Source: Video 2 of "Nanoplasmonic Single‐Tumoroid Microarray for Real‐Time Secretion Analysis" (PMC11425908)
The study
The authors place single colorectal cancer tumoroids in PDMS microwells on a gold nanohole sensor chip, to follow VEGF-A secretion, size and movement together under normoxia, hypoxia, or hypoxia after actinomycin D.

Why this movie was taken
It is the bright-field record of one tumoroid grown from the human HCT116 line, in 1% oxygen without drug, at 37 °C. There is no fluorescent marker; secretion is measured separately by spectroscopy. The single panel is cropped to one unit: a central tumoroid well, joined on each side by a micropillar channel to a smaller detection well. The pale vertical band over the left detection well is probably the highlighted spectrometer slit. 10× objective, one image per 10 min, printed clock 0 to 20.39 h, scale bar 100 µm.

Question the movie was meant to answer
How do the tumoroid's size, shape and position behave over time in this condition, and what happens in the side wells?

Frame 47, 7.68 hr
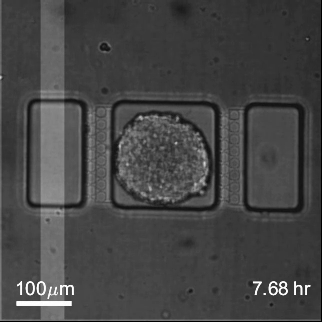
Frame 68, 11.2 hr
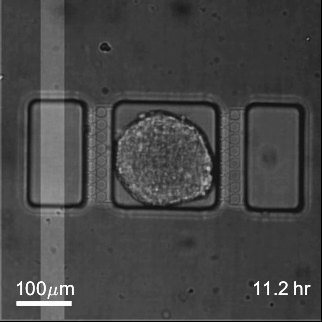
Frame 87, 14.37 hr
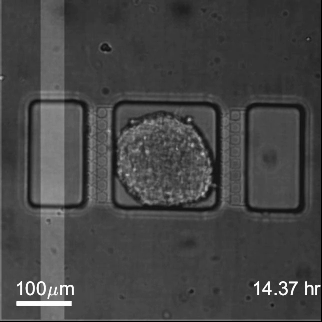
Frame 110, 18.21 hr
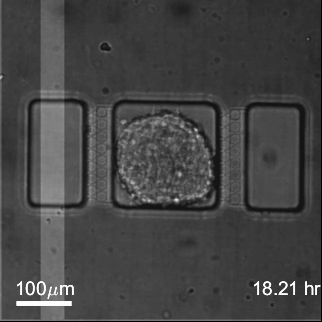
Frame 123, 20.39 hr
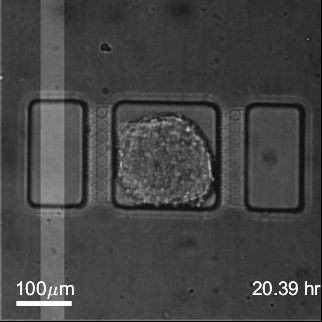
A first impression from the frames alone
An off-margin bead at the wall elongates just before a thin cell sheet fills the same corner: possible pioneer-led local wetting. Frames: a small body sits just off the upper-left margin at nearly one place beside the wall from about 15.7 h, still separate at 17.4-18.2 h. It looks drawn out at 18.55 h. By 19.2-20.4 h a low-contrast sheet with a nearly straight upper edge and almost no dark rim ends at about that level. The rest of the margin keeps its rounded, dark-rimmed edge. Knowledge: aggregates spread where wall adhesion exceeds cell-cell cohesion, and leader cells can start this. Inference: the body may be a wall-attached cell that seeded or guided the sheet, so it need not be a shed cell passively reabsorbed. Alternatives are coincidence, or a sheet edge that was already present out of focus.

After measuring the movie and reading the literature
Bead by wall precedes, but needn't seed, sheet
In one tumoroid, a cell-sized bead sits where a thin pale layer later fills the gap to the wall, but a second corner of the same well filled without a free bead being seen in it first, so nothing shows that the bead started the layer.

What went against my reading comes first. The bead is there from about frame 94, before the main loss of the tumoroid's dark rim, and with a wider measuring window the abrupt rim loss falls at frame 115, after the bead changes shape at 111. The order of events in the upper-left gap therefore does not refute a pioneer cell. Attachment, height, cell identity and cause cannot be tested: the movie is one unlabelled plane of one tumoroid.

The bead is real: about 8-10 by 5-6 um, within about 9 um of one place up to frame 110. The fill is real by eye: from frame 116 (19.2 h) grey texture reaches the wall, ends near the bead's level and shows little dark rim. The 'elongation' is mainly a turn from horizontal to vertical with dimming; aspect ratio rises only from 1.4-1.8 to 1.8-2.1.

Does a sheet need such a bead? Two corners of this well fill. In the lower-left one, texture rises above its earlier range (maximum 3.5) from frame 106 and reaches 9.1 at 118. No free body is seen in that corner at frames 84-105, although a bright body sits at its margin edge at 104-106, and a body deep in the corner appears only at 110-118, after filling began. So a free bead first is seen in 1 of 2 filling corners, and the first reader's statement that the rest of the margin stays rounded is wrong. A grey wedge had also entered the upper-left gap at frames 54-66 and withdrew, but a body touching the margin came before it too. Upper-right and top gaps stay nearly flat, against a general focus change.

Of five other movies, one (HCT116, normoxia) shows corner mottling, by eye, with a bright body within the corner only later; my measurement there was unreliable because control corners rose as well. None showed a free bead followed by a sheet, in sampled frames. Bright bodies are common on all five.

The best account is patchy spreading of a growing aggregate into wall gaps, with a loose body overrun on the way (about 60%, inferred). A pioneer cell (15%), the tip of an unseen protrusion (15%) and debris (10%) remain.

The paper analyses area and displacement only; Figs 1-6 show nothing of this, and the supplement's images could not be opened. Aggregates spreading by precursor films with motile edge cells are known (PMC5691206). What is new is only the setting.

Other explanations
1. Pioneer or guide cell seeds the sheet: about 15%. Seen for: place, bead before main fill, edge at its level, a body before the earlier wedge (1-2 of 2 episodes in this gap). Against: lower-left corner fills with no free body seen (1 of 2 corners); 'elongation' is mostly a turn. Attachment and causation untested.
2. The body is the in-focus tip of a protrusion or film already present out of focus: about 15%. For: body at 50-53 touches the margin; grey link under the bead by eye. Against: looks separate for about 20 frames; brightness under it mostly flat.
3. Debris deposition or focus change: about 10%. For: low contrast, dimming at 111, faint mottle also in the normoxia upper-right gap beyond an intact rim. Against: upper-right and top gaps of this well stay near flat, so no field-wide focus shift.

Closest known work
Nearest opened: PMC5691206 (opened): an aggregate on fibronectin spreads as a monolayer precursor film driven by motile peripheral cells. Same: thin layer leaving a rounded aggregate. Differs: flat coated glass, no side wall, no detached cell ahead. What is left as new is only the setting (HCT116 in a PDMS well, local corner fill) and an untested bead coincidence.
PMC12442610 (opened in part): breast DCIS spheroids wet matrix-coated substrate with foot and precursor film. Differs: cell type, flat substrate, no pre-attached cell.
PMC6769856 (abstract only): KRT14 leader cells in ovarian spheroid mesothelial clearance; different assay.
PMC11908352, PMC11696905 (abstracts only): active wetting; cohesive spheroid spreading. No paper found on a separate wall-attached cell seeding a sheet; six searches only.

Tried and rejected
Automatic brightest-point tracking jumped to wall or margin spots at 98-99 and from 116; hand-seeded moments fail at 98-99. First lower-left texture windows included rim or wall and showed nothing or little; the corner's deviation from its own earlier state detects the fill. My earlier claim that rim loss clearly precedes the turn did not survive a wider window. In the normoxia movie, deviation from frames 10-19 rises from 2 to 19-20 in the lower right but also to 25 in the upper right, where by eye the rim is largely intact, and to 12 in the intended lower-left control; this measure mixes drift and rim motion there and cannot count as confirmation. Drift in the main movie is about 1-2.5 px in total, mostly before frame 31.

